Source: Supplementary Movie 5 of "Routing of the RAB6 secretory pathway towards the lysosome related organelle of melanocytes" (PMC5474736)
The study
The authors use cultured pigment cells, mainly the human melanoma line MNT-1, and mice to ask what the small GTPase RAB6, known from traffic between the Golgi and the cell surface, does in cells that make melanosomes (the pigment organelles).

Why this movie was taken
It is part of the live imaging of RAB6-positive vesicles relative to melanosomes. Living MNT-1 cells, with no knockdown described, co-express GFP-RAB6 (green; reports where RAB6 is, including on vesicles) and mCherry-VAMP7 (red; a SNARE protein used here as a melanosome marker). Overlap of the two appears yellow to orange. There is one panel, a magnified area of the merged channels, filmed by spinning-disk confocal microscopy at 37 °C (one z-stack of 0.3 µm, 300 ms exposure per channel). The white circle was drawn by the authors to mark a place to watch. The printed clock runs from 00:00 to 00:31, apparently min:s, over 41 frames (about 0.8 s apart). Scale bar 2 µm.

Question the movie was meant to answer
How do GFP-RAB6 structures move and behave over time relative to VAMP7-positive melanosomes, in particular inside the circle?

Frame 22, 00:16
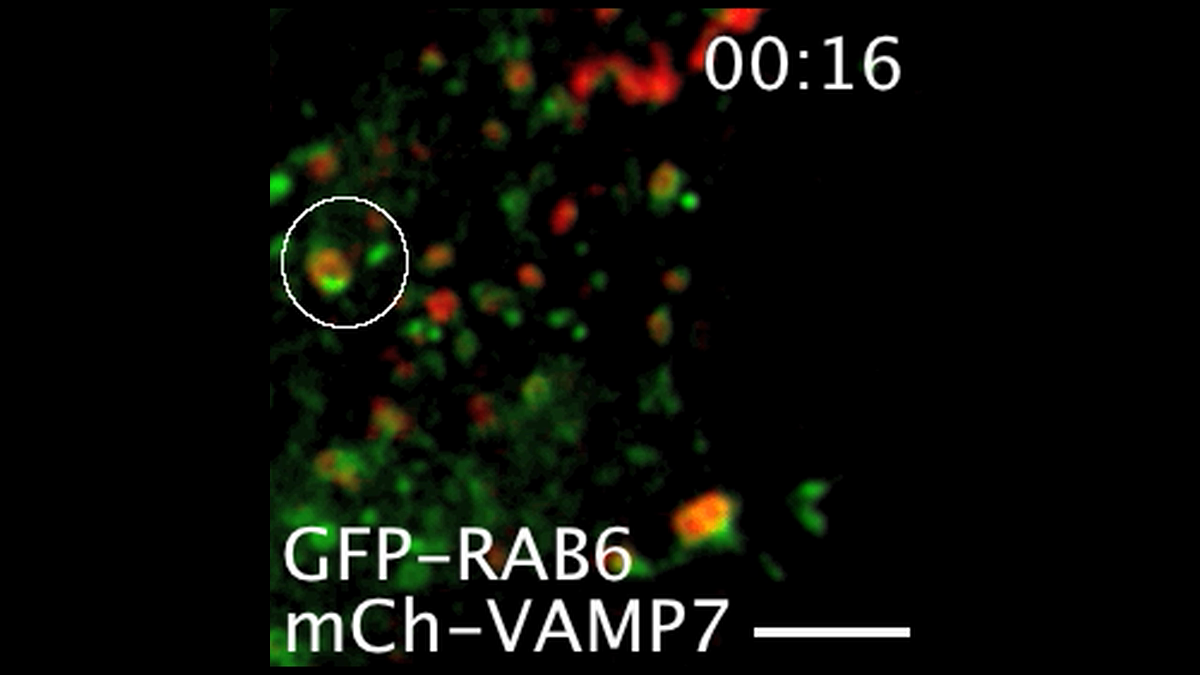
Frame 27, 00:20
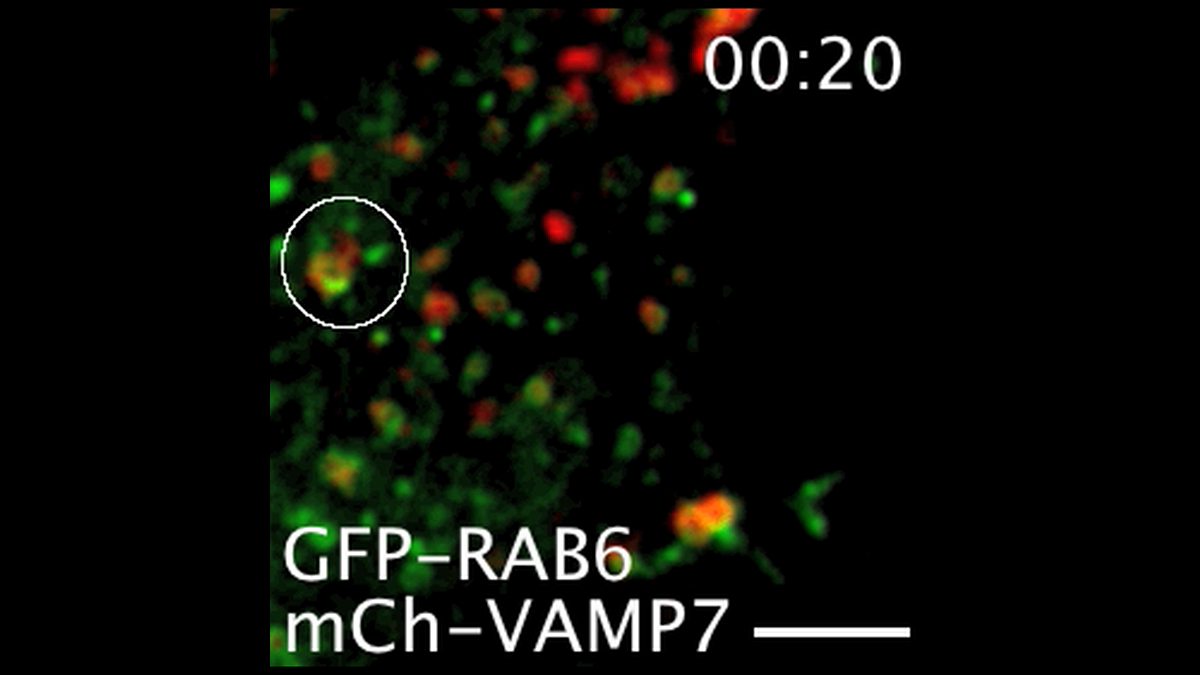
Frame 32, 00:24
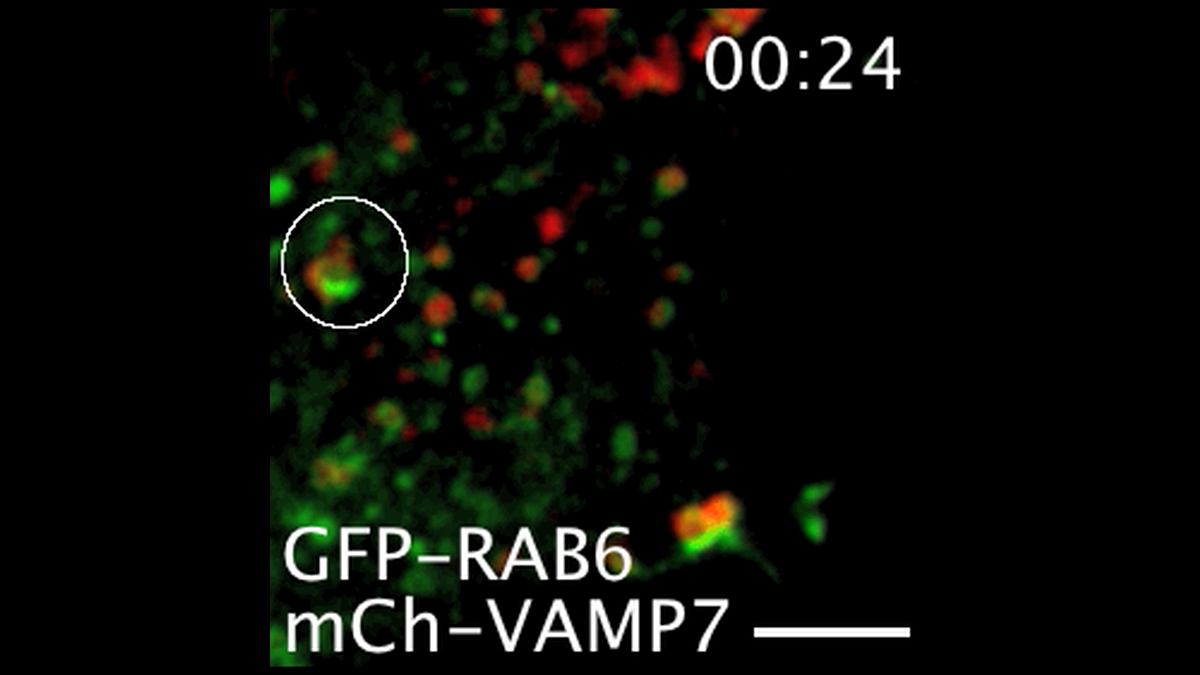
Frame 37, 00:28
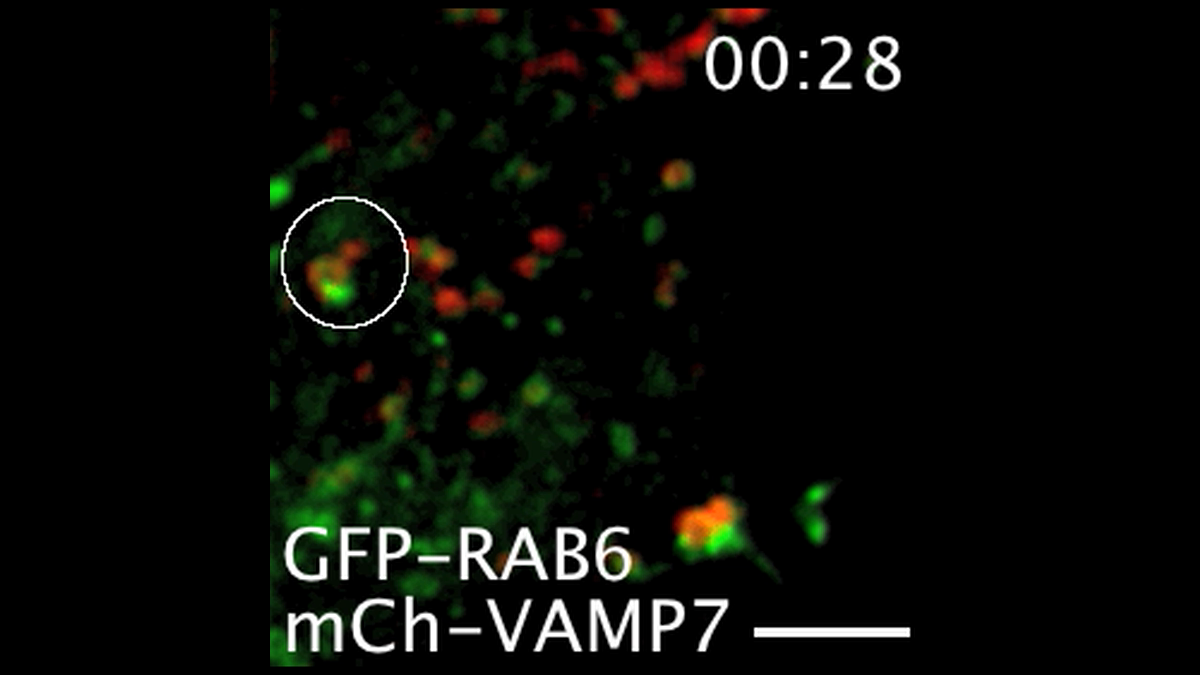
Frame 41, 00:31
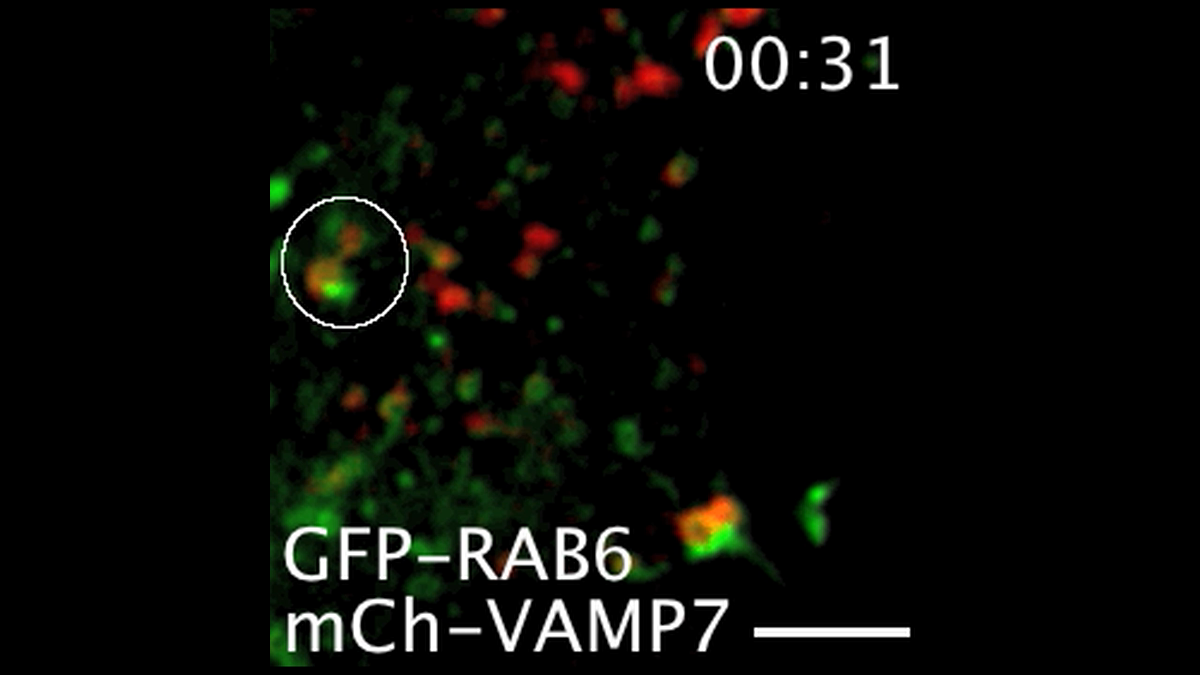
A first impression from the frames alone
A VAMP7 lobe reaches the waiting RAB6 carrier just before the carrier moves onto the melanosome. Seen: the rod-shaped RAB6 carrier waits near the melanosome from about frame 20. VAMP7 signal builds between them, and by frames 28-29 a VAMP7 lobe on the upper flank touches or nearly touches the rod. In frame 30 the rod turns and moves closer. In frame 31 it is a streak along the near flank, and in frame 32 it is no longer separate. Known: VAMP7 is a SNARE that acts in carrier fusion with melanosomes. Inference: the VAMP7 lobe could be a tubule or small VAMP7 carrier that captures the waiting RAB6 carrier, so the acceptor would reach out for its cargo carrier. The notes describe the lobe and the carrier separately. This is one event and may be coincidence or projection.

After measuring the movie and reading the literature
Red bud beside a carrier: capture not shown
In one event in one pigment cell, a small VAMP7-labelled body on a melanosome comes within the blur of the microscope of a paused RAB6 carrier about one second before the carrier slides down the melanosome's side and appears to join an earlier carrier, but one event cannot show that the red body caused the move.

Carriers marked by RAB6 pause beside VAMP7-positive melanosomes. The first reader proposed that a VAMP7 lobe reached out and captured one. This rests on one event, and depth, repeat and the need for VAMP7 could not be tested. Capture is therefore untested, and the evidence leans against it.

What is seen: a rod-shaped carrier waits in frames 20-29. VAMP7 beside it jumps at frame 27 (26-54 before, then 92, 123, 100), the edge gap falls to 0.06, 0.01 and 0.00 µm in frames 27-29, and the rod makes the largest step of its wait from frame 29 to 30. It is a streak in frame 31 and no longer separate in frame 32. The stated order of events is confirmed.

Against capture: a gap of 0.04 µm existed in frame 21 without effect, and all these gaps are about at or below resolution. The rod passes down the flank, not into the lobe. One of the two carriers that docked on this melanosome did so without the lobe, though it arrived fast and is an imperfect control. In the NPY movie, the one other movie that could be read, a VAMP7 bump touched a cargo rod and they were apart a frame later.

For a link: the largest step follows closest contact, and the lobe dims or shifts in frames 30-34 as the rod moves, returning by frame 35. A shared local movement would also give this.

Where the carrier goes is better supported. The lower RAB6 patch gains about 31,000 units, close to the rod's 34,000, which fits the rod joining the docked carrier. Cautions: the patch was already rising, the movie is denoised, and overlap within the blur looks the same as merging.

The best account, about 65%, is that the carrier slid to an occupied docking site while a small VAMP7 organelle or bud happened to lie beside it. Buds would be ordinary: VAMP7 is known to be retrieved from melanosomes.

The paper already shows the event. Fig. 3b is every second frame of this movie, with the lobe visible but not labelled itself. Supplementary Fig. 3a is another carrier, without VAMP7. A referee asked about this very step, naming a "VAMP7 vesicle"; the authors answered that two RAB6 vesicles merged and later moved away. The merging fits these measurements; the moving away is not seen by frame 41. What remains unreported is only the lobe's timing in one event. The figure's printed times also seem compressed about twofold against the movie clock (inference).

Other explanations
1. Shared cause, about 15%: a local push, pull or rotation moves rod and lobe together in frames 30-34. For: both change in the same frames. Against: not independently measured.
2. VAMP7 lobe captures the carrier, about 10%. For: order of events, sub-resolution gap, largest step one frame after contact. Against: proximity in frame 21 without effect; motion past, not into, the lobe; 1 of 2 dockings on this melanosome had no lobe; the NPY counter-case. Weak against: 13 of 34 tracked RAB6-only puncta spent at least half their track within 0.2 µm of VAMP7, each with net displacement of 0.24 µm or less. Some of these may already be docked, some are repeat tracks of one site, the linking favours slow objects, and the rod's own net displacement in that test is only 0.25 µm. Track ending within 2 frames, 12% in contact vs 8% out, leans towards an effect but the frames are not independent.
3. Projection, sequential channels, or the carrier leaving focus or losing RAB6, about 8%. For: single plane; a reviewer raised RAB6 loss. Against: green gained at the bottom about equals green lost.
4. Global drift or focus change, about 2%. Against: reference green falls smoothly with no step at frames 27-32.
Identity of the lobe (bud, retrieval tubule or separate vesicle) stays open: a neck is visible in several frames and near-separation in 38-41, while wandering red spots nearby at frames 21-24 fit an arriving vesicle.

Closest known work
Nearest, opened: PMC5474736 (source): the same event, shown and described as docking and RAB6-RAB6 merging. What is left: only the timing of the unlabelled VAMP7 lobe, 1 event.
PMC7308992 (review, opened): VAMP7 is recovered from mature melanosomes with Rab32/38-Varp and myosin VI, citing Dennis et al. 2016 on tubular carriers. Same: VAMP7 carriers leaving melanosomes. Differs: no RAB6 contact. The original, PMC4970331, could not be opened.
PMC4582192 (passages opened): VAMP7 as melanosomal R-SNARE for STX13 carriers. Same: VAMP7 in carrier fusion. Differs: a different route, no lobe in the passages read.
PMC7360120 (passages opened): ELKS1 captures Rab6 cargo in nerve terminals. Same: acceptor-side capture. Differs: captor is ELKS.
PMC12583604 (abstract only): VAMP7 vesicles anchored to lysosomes by BLTP3A. Same: small VAMP7 body on a lysosome-type organelle. Differs: no RAB6, no melanosome.

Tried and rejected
Puncta tracking to test whether VAMP7 proximity predicts track end: 12% vs 8%, 34 tracks of at least 6 frames, not decisive. Same-radius angle control mixes in the melanosome body, so it shows only that the gap is not exceptional. Sector peak-finder valid for the rod only in frames 20-30; tracked lobe values before frame 27 in a check sit on the melanosome edge and were not used. Duplicates, drift and bleaching rejected as causes. Withdrawn from my first draft: that the lobe simply persists at steady brightness; it dips in frames 30-34.

